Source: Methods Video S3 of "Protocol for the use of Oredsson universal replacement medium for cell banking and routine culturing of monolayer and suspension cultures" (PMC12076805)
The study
The authors give protocols for thawing, routine culturing and freezing cells in OUR medium, an open-formulation medium free of animal-derived components, with VERO, A549, THP-1 and Jurkat cells as test cases.

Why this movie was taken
Cells are usually viewed only at single time points, so the authors used time-lapse imaging to follow their behaviour over several days. The movie shows A549 human lung cancer cells (printed as "A540" in the caption, apparently a typing error), an adherent line, in OUR medium containing albumin (HSA) from human serum; a companion movie uses recombinant HSA. Single panel, greyscale phase contrast, 10X objective on an M3 holographic microscope; no fluorescent marker. The stated interval is 10 min over 94 h; the file has 588 frames. No clock or scale bar is visible, and the time since seeding is not given.

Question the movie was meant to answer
How do A549 cells behave over several days in OUR medium with serum-derived HSA?

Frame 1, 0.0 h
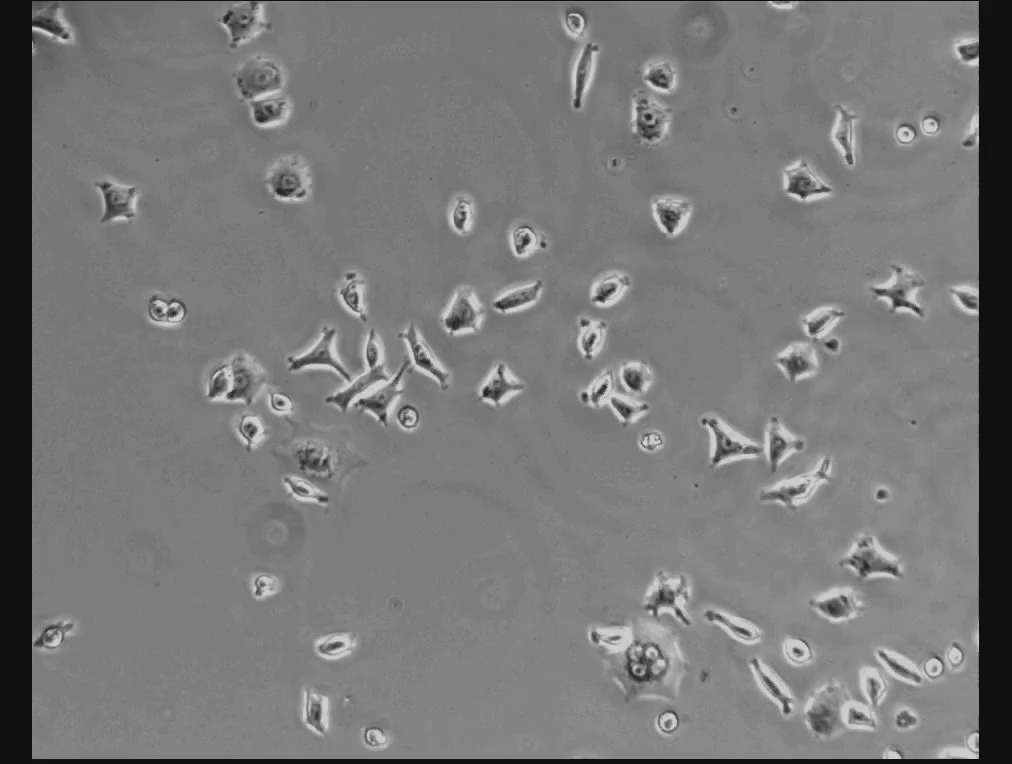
A549 cells are lung adenocarcinoma cells with features of the alveolar type II epithelium. They need a surface to grip: integrins bind matrix proteins, actin pushes out protrusions, and the spread cell can then crawl, grow and divide. In other cultures they typically build epithelial islands and eventually a sheet. Serum normally supplies adhesion proteins and growth factors along with albumin. Here a defined medium does that work: the published OUR recipe adds human fibronectin, vitronectin, laminin and collagen, EGF and other growth factors (PMC10313884), with albumin probably acting mainly as a carrier for lipids and other small molecules. The movie asks whether the cells stay attached, move, divide and survive over days.

The population is now sparse and mostly single, with much free substrate and only a few loose groups. Most cells have attached, but spreading is uneven: spindle, triangular and star-shaped cells are pinned at a few narrow tips with concave edges between them, suggesting contractile tension between a few firm adhesion sites. A few are broad and flat, including a very large cell whose centre holds several round bodies, perhaps vacuoles, nuclei or engulfed material. Scattered round, phase-bright cells could be unattached, mitotic or dying, and one rounded pair may be newly divided daughters; a single frame cannot decide.

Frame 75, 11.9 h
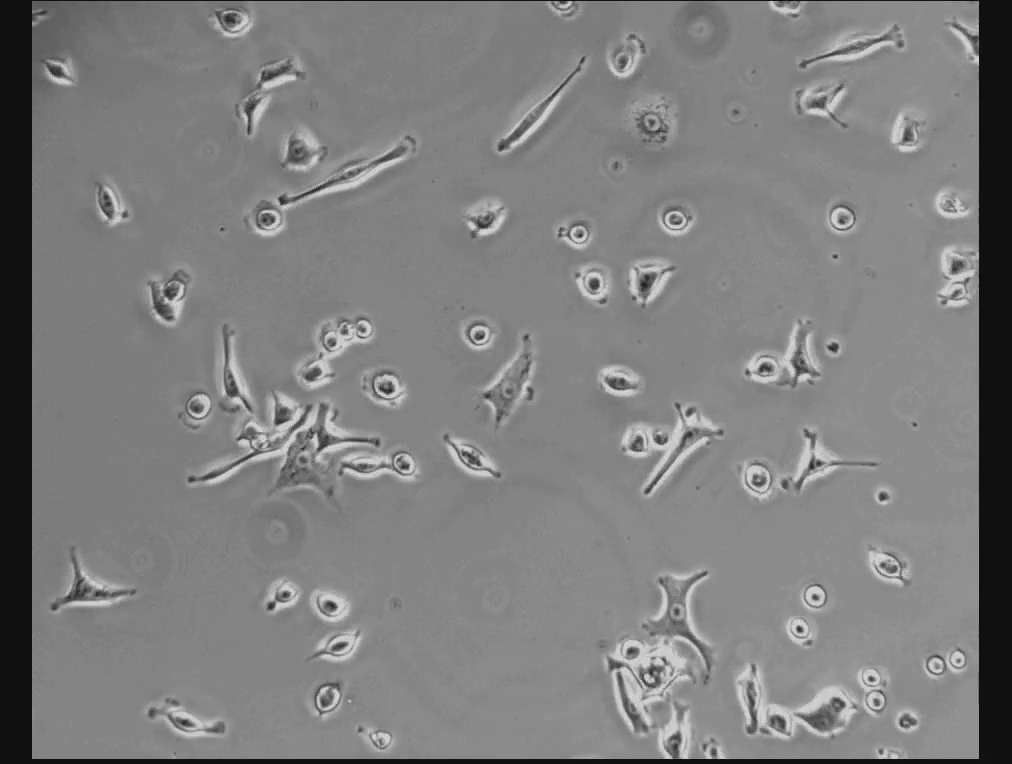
The attached A549 cells are crawling and repeatedly remodelling their adhesions, but they have not built an epithelial sheet. Several have become very long spindles with a small foot at each end, and others are three-armed with a thin trailing process. This fits protrusion outpacing rear release, with actomyosin pulling on a few firm adhesions. The star-shaped cell beside the very large cell drew its arms into a longer, flatter, polarised form, so some spreading does progress.

Division has already begun. Near the very large cell, a round cell split into a touching pair at about 4.2 h, and one daughter was elongating by 5.9 h.

The large cell with round bodies lost its broad skirt from about 6 h and contracted as neighbours pressed around it; whether this is stress, early death or reshaping is open.

Other round cells, including a separated pair, stay round and nearly in place for many hours, far longer than a typical mitosis, so they are more likely weakly adherent, arrested or dying. In the earlier touching pair, one partner slowly spread while the other stayed round on top of it, leaving their origin as daughters unproven. Cell cover is roughly unchanged, so motility, not growth, dominates so far.

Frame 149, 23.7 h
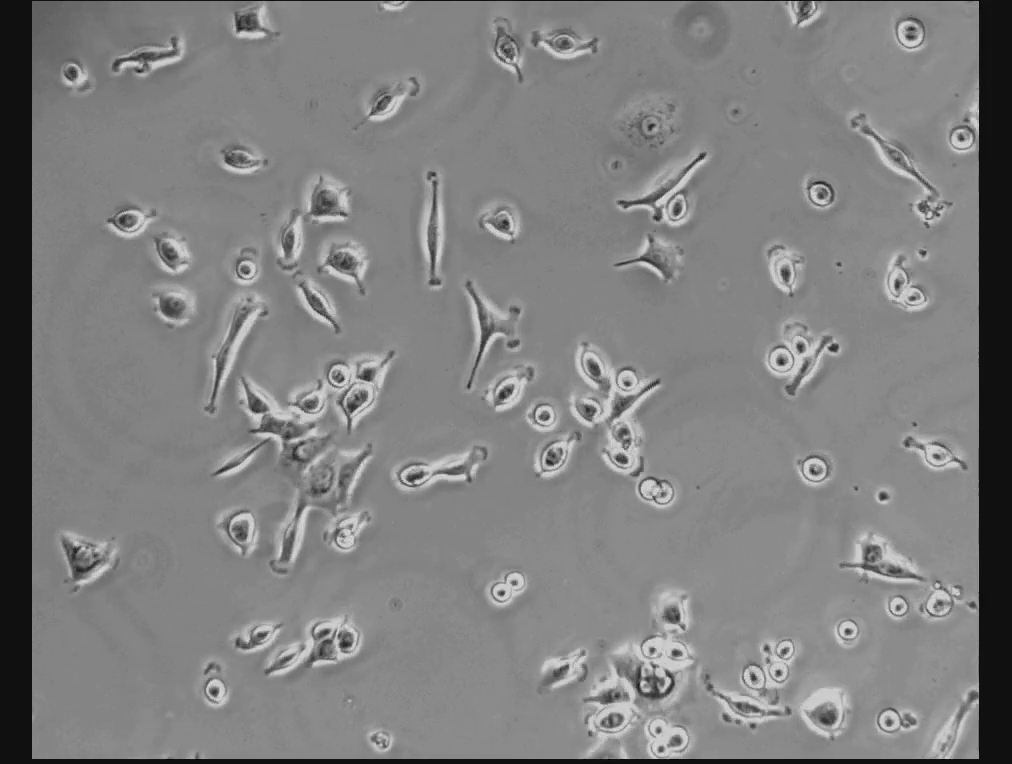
The A549 population is now dividing more often as well as crawling, and three divisions can be followed on open substrate. At lower left, a round cell became a touching pair at about 14.1 h. In the open centre, one cell rounded by 18.4 h and was a pair by 18.9 h; a neighbouring spindle rounded by 18.8 h and cleaved at 19.9 h. This is mitotic rounding followed by cytokinesis. The first central pair had flattened by 20.2 h, whereas the second pair is still round almost four hours after cleavage, its daughters often overlapping. Re-spreading therefore varies between cells in the same medium, probably with how quickly each rebuilds its integrin adhesions, and a long-lasting round pair can still be daughters.

Loss occurs too: one granular cell on the right had broken into a cluster of fragments by 13.5 h, consistent with apoptosis.

Cells still gather and scatter. They packed around the broad, flat cell on the left, then loosened again, so contacts are probably too weak or short-lived to build an epithelial island. The large cell with internal round bodies persists among neighbours, making early death less likely.

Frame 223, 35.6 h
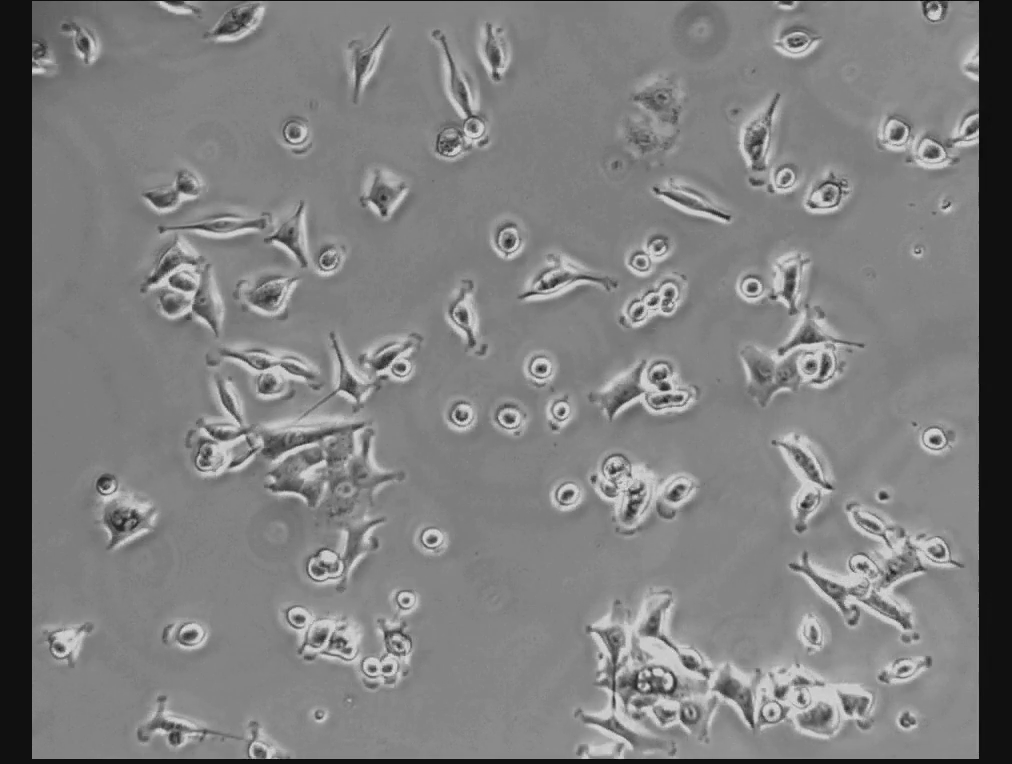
The A549 cells are still sparse and motile, but some contacts now last, and flat patches are appearing. Around the large cell with internal round bodies, neighbours that were mostly compact have spread and linked sideways into an irregular band. Flat cells also broaden the left-hand patch. Matrix laid down by the cells may be improving grip there, though local sticking or division could also build these patches.

The very flat, granular cell near the top has divided. It was still thin at 30.2 h, had drawn up into a smooth oval by 30.3 h, was cleaved across the middle by 30.8 h, and left two daughters that were spreading by 31.1 h and flattening again afterwards. Even the flattest cells therefore round up, divide and re-attach within about an hour.

Not all long-rounded cells are dying: one, round on open substrate until 29.7 h, appears to have put out feet by 31.6 h and elongated afterwards.

The central pair of round daughters kept overlapping and separating, was two cells again at 31.0 h, and at 33.5 h looked like one cell enclosing a round body. Simple overlap is the likeliest reading; a vacuole or cell engulfment (entosis), known in poorly attached epithelial cells, remains possible. Cover rises modestly, so growth remains slow.

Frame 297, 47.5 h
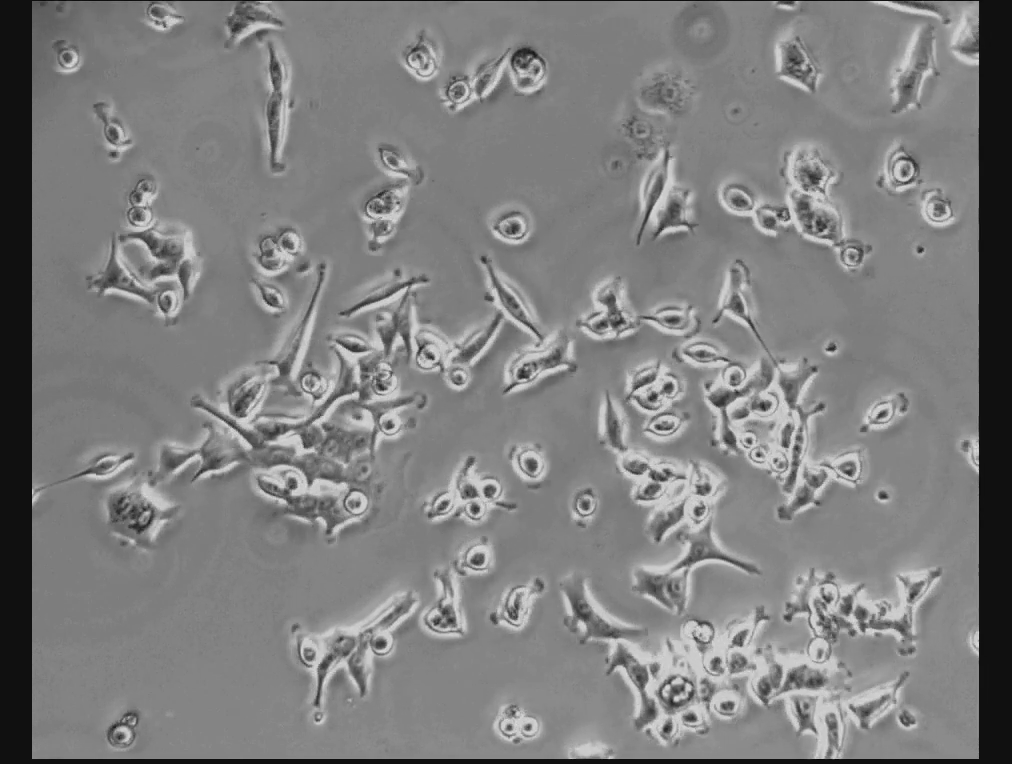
The A549 population is now growing clearly, and its cells are gathering into larger but still loose groups. Scattered cells and small clumps to the right of centre joined into an irregular cluster by about 45 h, while the left-hand patch gained spindles and rounded cells along its upper edge. Migration supplies part of this and division another part. In the open space above the lower right-hand group, one cell that had rounded by 42.0 h was a touching pair by 42.8 h, and a neighbour that rounded as its foot withdrew at about 42.5 h was a pair by 43.2 h, so rounding to cleavage took under an hour.

The groups constantly rearrange: chains extend, bend and break, and rounded cells sit on or among flat ones. Cells apparently hold one another without forming a smooth-edged epithelial sheet, probably because contractility and motility outcompete their junctions. Spread cells between groups may bridge them later.

The large cell with internal round bodies persists, which argues for a tolerated, long-lived state.

The two granular daughters near the top have flattened until they are nearly as thin as their parent. Each keeps a clear nucleus while barely moving, so these cells are alive and spread well but crawl little.

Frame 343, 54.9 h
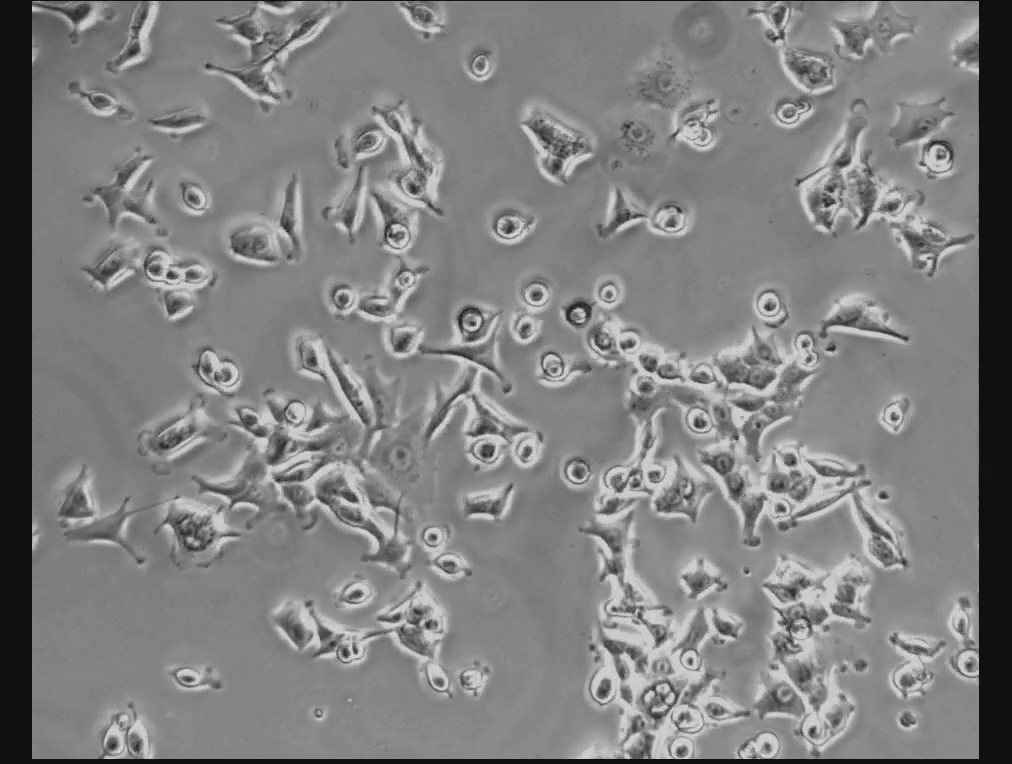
The A549 cells are linking their loose groups into a branching network, while density keeps rising modestly. Between the right-hand cluster and the group around the large cell with internal round bodies, star-shaped cells kept changing their arms and contacts, and a gap was still open at about 52.5 h. By 53.6 h elongated cells spanned it, and a bridge remains. This supports my earlier suggestion, and migration with cell–cell adhesion probably did most of the work. A thin, straight trailing fibre at 51.2 h suggests firm rear adhesions releasing late.

Dumbbell-shaped round pairs at about 49.9 and 51.2 h look like late cytokinesis, so division probably contributes, alongside cells crossing the field edges.

In the left-hand patch, one cell has become so thin that its nucleus stands out, while neighbours stay narrow or rounded. The medium therefore permits extensive spreading; local matrix or cell state may limit the others.

The two granular daughters near the top likewise stay very thin, with nuclei still visible, and hardly move although smaller cells crawl beside and partly over them. In this medium, strong spreading seems to go with slow crawling.

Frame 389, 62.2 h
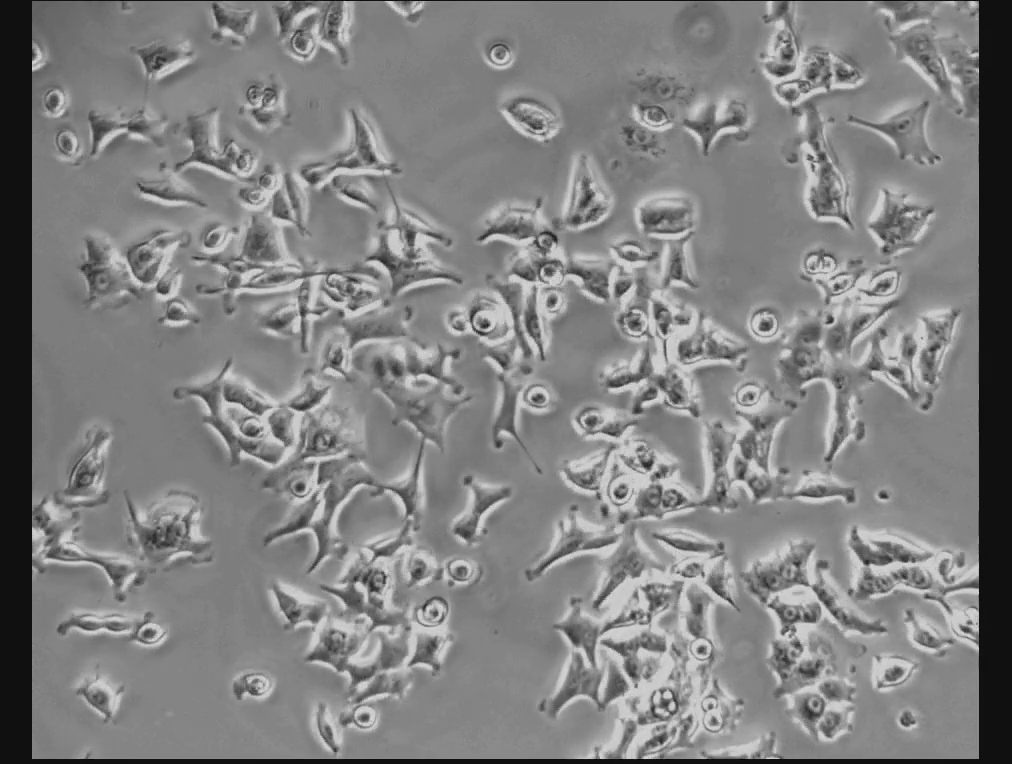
The A549 network is loosening and re-forming rather than maturing into a sheet, while coverage keeps rising modestly. The bridge I described did not last: it parted on the left by about 56.8 h, and by 58.7 h a clear gap separated the upper right-hand cluster from the group around the large cell with internal round bodies. By 62.2 h elongated cells again reached across at one end. Contractility and crawling probably break weak junctions faster than they mature. Long, taut processes and concave margins also persist in the left-hand group.

Attachment itself can progress in isolation. A round cell in the upper open area stayed put, flattened into a broad oval by about 57.3 h, then gained angular corners, as expected when adhesions anchor contractile actin. A matched, touching pair at upper right looks recently divided, but I can't trace its parent.

The two thin granular cells stayed put with their nuclei visible while a smaller, rounder cell moved over and between them. They offer it a surface to cross rather than a barrier.

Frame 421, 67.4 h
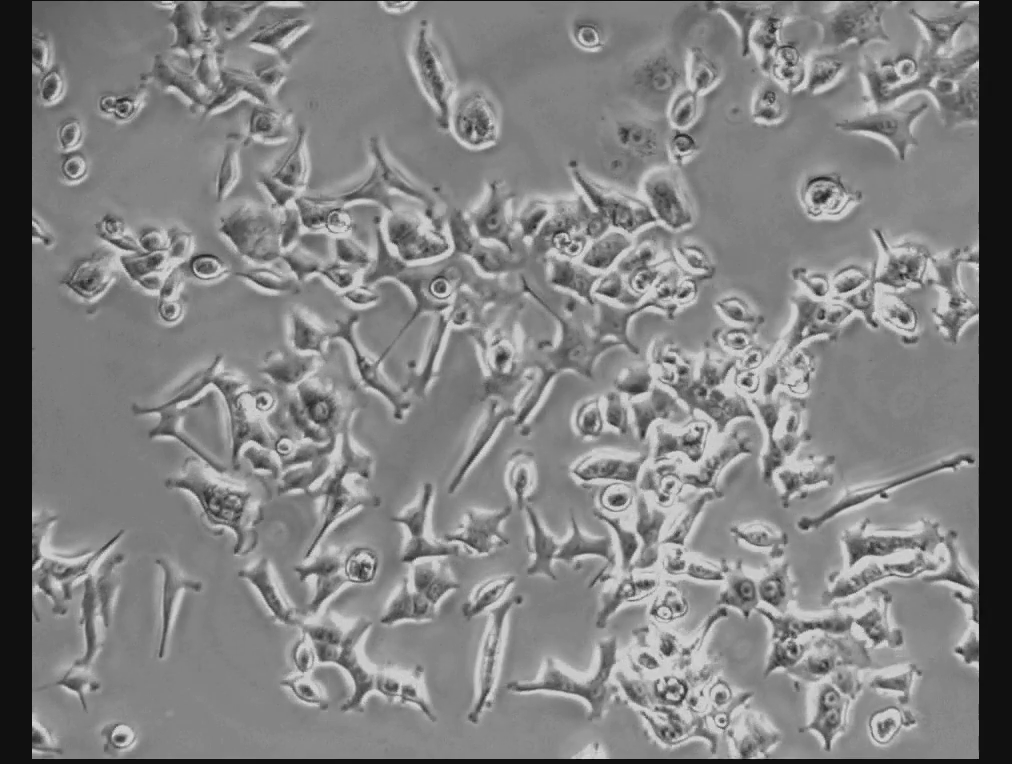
The A549 cells are still reorganising under tension, joining groups in one place while pulling apart in another. Upper groups linked into an irregular belt by about 65 h, and the right-hand cluster closed its gap with the group below by 64 h. Meanwhile a thin, straight strand tethered a flat cell to the lower left-hand group until 65.6 h, then was gone by 66.6 h, leaving a wider space. Cell–cell adhesion probably gathers neighbours, while actomyosin traction breaks weaker links. On the right, a spindle lengthened markedly after 64.8 h, with a foot at each end, suggesting its two poles pull in opposite directions.

Division continues: a round cell at the edge of the right-hand cluster cleaved into a touching pair at about 64.0–64.2 h. By contrast, a spindle at upper right rounded between 64.2 and 64.6 h and stayed compact for about three hours without dividing, so prolonged mitosis or stress is possible.

The two thin granular cells near the top persist, each with a clear nucleus, beside a linked pair of cells that keeps stretching and shortening.

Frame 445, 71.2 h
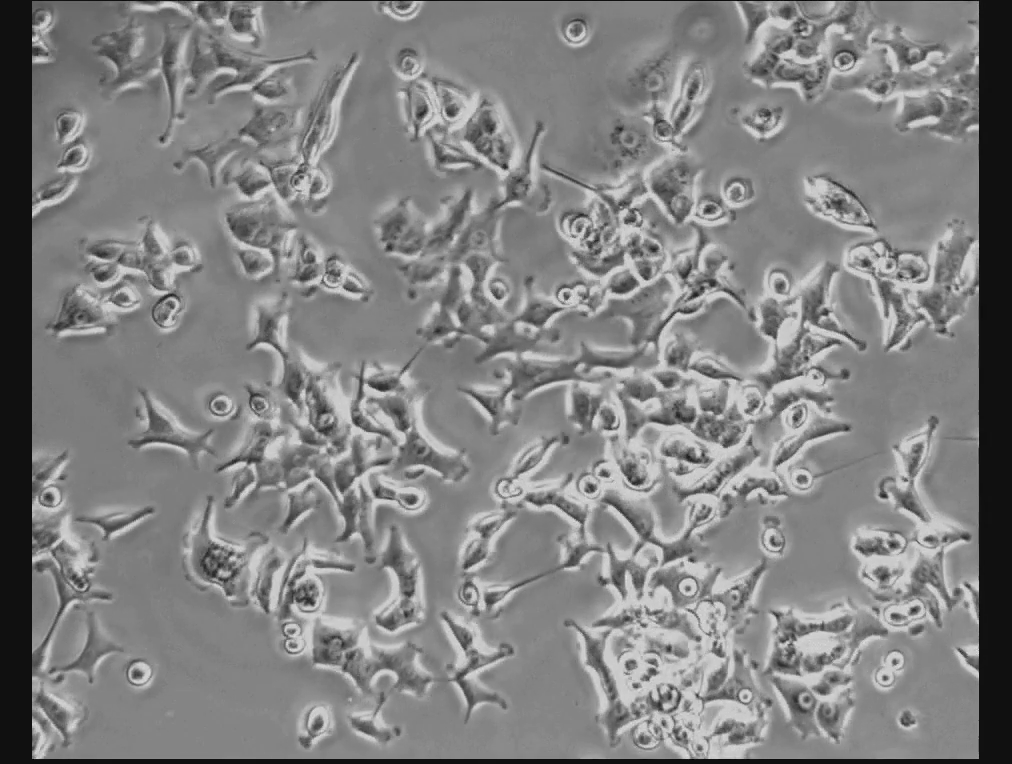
The A549 cells are still dividing while contractile cells keep remaking the network, but not every cleavage holds. Just right of centre, below the main cluster, one cell rounded by 67.9 h, with a dark central plate suggesting aligned chromosomes, and was a pair by 69.0 h. The pair narrowed to a dumbbell at 69.3 h and was one oval at 69.5 h. From 69.6 h a single round cell crawled away. Cytokinesis probably failed, leaving one cell with two nuclei, although one daughter lying over the other cannot be excluded.

Two touching cells beside the upper granular cell stretched and rounded together throughout, so their pairing is not a new division. Other matched round pairs are present, and round cells pile up in the lower right-hand cluster.

The upper belt broke on its left by 71.2 h, as elongated cells from its centre joined the right-hand cluster. The long spindle on the right thinned to a fine strand; by 71.2 h a round cell remained at its cluster end, suggesting its body was pulled in while a distant adhesion held.

The rounded upper-right cell re-elongated from about 67.5–68 h without dividing, so its rounding was reversible. Temporary adhesion loss or mitotic slippage could explain it.

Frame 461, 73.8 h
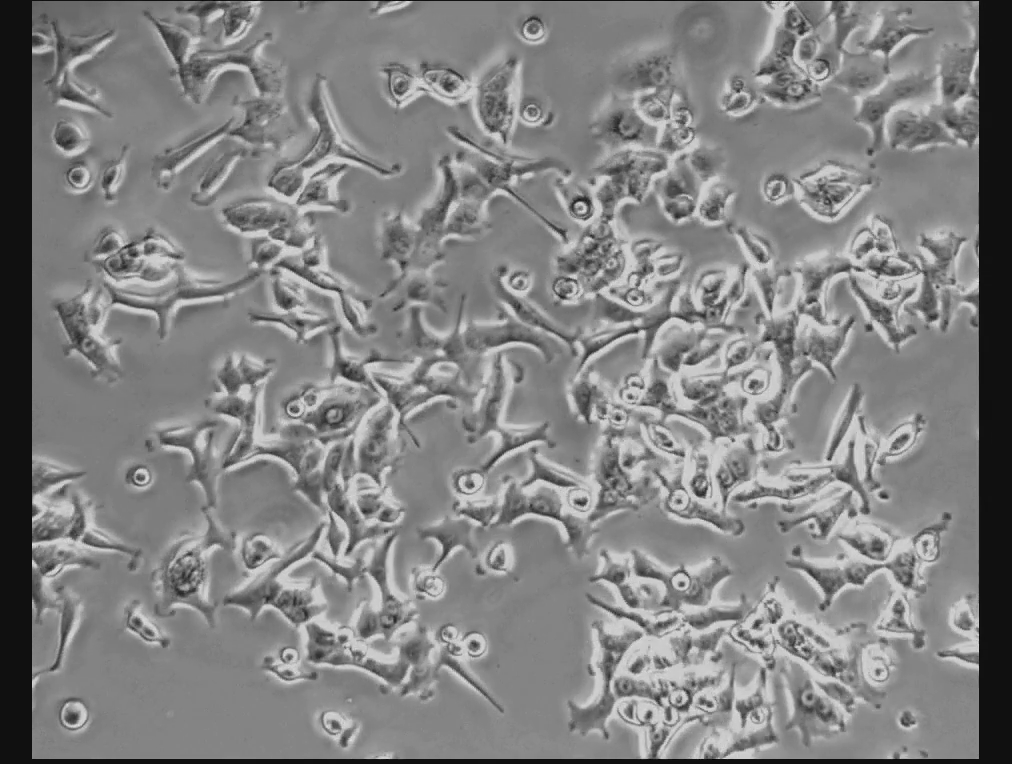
The A549 cells are still dividing, and contractile crawling keeps redistributing them between groups. At the left edge of the right-hand cluster, a rounded cell at 71.7 h was a touching pair by 72.0 h, as was a round cell on open substrate at lower left, consistent with cytokinesis. The cluster pair was still round at 73.8 h, whereas the lower-left daughters appear to have begun elongating, so re-spreading probably varies with local adhesion.

The right-hand cluster pulled away from the crowded group below. A spindle still reached across at 72.5 h but had withdrawn by 73.3 h, leaving a clear gap by 73.8 h, probably because actomyosin tension outlasted the adhesion at its lower end. The lower heap loosened into more elongated cells, suggesting some piled cells gained a grip on the substrate. On the left, a spindle lengthened from 73.0 h and now links two groups. The fine strand on the right was gone by 71.7 h, consistent with late release of its anchor.

